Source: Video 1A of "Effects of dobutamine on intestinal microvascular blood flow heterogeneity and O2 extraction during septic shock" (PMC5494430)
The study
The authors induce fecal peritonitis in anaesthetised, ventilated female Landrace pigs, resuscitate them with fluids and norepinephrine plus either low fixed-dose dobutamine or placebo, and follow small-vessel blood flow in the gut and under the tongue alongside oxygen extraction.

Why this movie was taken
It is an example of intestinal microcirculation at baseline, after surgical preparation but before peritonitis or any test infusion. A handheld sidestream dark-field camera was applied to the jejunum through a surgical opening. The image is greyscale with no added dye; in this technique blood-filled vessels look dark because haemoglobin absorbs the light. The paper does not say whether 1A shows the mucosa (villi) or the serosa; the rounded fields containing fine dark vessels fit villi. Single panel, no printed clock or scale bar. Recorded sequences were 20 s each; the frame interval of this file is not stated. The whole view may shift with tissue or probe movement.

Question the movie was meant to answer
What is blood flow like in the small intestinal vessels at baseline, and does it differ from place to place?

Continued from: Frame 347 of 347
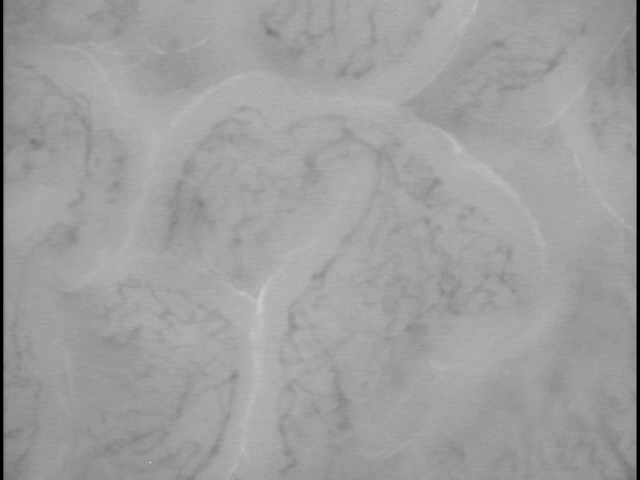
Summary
Jejunal villi, as this tissue most likely is, carry red cells through capillary meshes beneath the epithelium. In villi generally, an arteriole runs to the tip, divides along the crests and feeds a mesh that drains toward the base [PMC11476829]. Times are frame numbers because the frame interval is not given.

The large central villus is folded, with two lobes sharing one rim. A vessel from one lobe rounds the end of the infolding and feeds a junction in the other. Red cells run from it along the cleft-side capillary and along a second branch to a cluster at the outer margin. From the opposite side, an inward branch carries cells toward the same cluster (clearest at frames 201–210 and 330–340), so the cluster is probably a drainage point.

Supply came in trains throughout. Gaps passed the feeding vessel and appeared in both branches about one frame later (for example frames 73–86). In the cleft-side capillary, gaps became shorter in frames 86–97, and flow slowed to about half around frames 157–175 before recovering. In the villus across the cleft, trains ran from an upper capillary into a limb and an inner loop. No lasting stoppage was visible in the capillaries followed. Capillaries that became traceable early did so probably through clearer focus, not recruitment.

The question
The movie answers partly. Baseline flow is present, and it differs from place to place and from moment to moment. In the cleft-side capillary, cells slow from the junction toward the bend, to about a third of their initial speed or less. The outer margin of the other lobe carries trains at only about a third of the cleft-side midway speed. Neighbouring branches of one junction can also differ, as during the slow phase at frames 157–175.

Many outer-margin beads looked steadily filled, but those are probably bends and say little about flow. Differences between whole villi are less certain, because focus varied and the tissue moved. Only relative speeds can be read; absolute flow and oxygen extraction cannot. One baseline recording also cannot show how typical this is, or how sepsis or dobutamine changes it.

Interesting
First, most gaps in the cleft-side capillary arrive from upstream, since the feeding vessel and both branches pale in sequence. Confidence is high for the upstream source and low for its cause: plasma skimming at an earlier branch, leukocytes or arteriolar vasomotion. The gaps show no regular rhythm. Labelled plasma and leukocytes, with arteriolar diameter measurements, could separate these.

Second, the slowing at frames 157–175 was local, because the other branch of the junction kept about its usual speed. A slow leukocyte or red cell crowding at the small loop beyond the midway stretch could raise resistance. Confidence is high for the slowing, moderate for its local origin and low for its cause. Fluorescent leukocytes and faster imaging would test it.

Third, opposed streams meet at the outer-margin cluster, so neighbouring capillaries there run in opposite directions. Confidence is high for the directions and moderate for drainage at the cluster. Following labelled red cells into deeper focal planes would show whether a venule leaves from it.

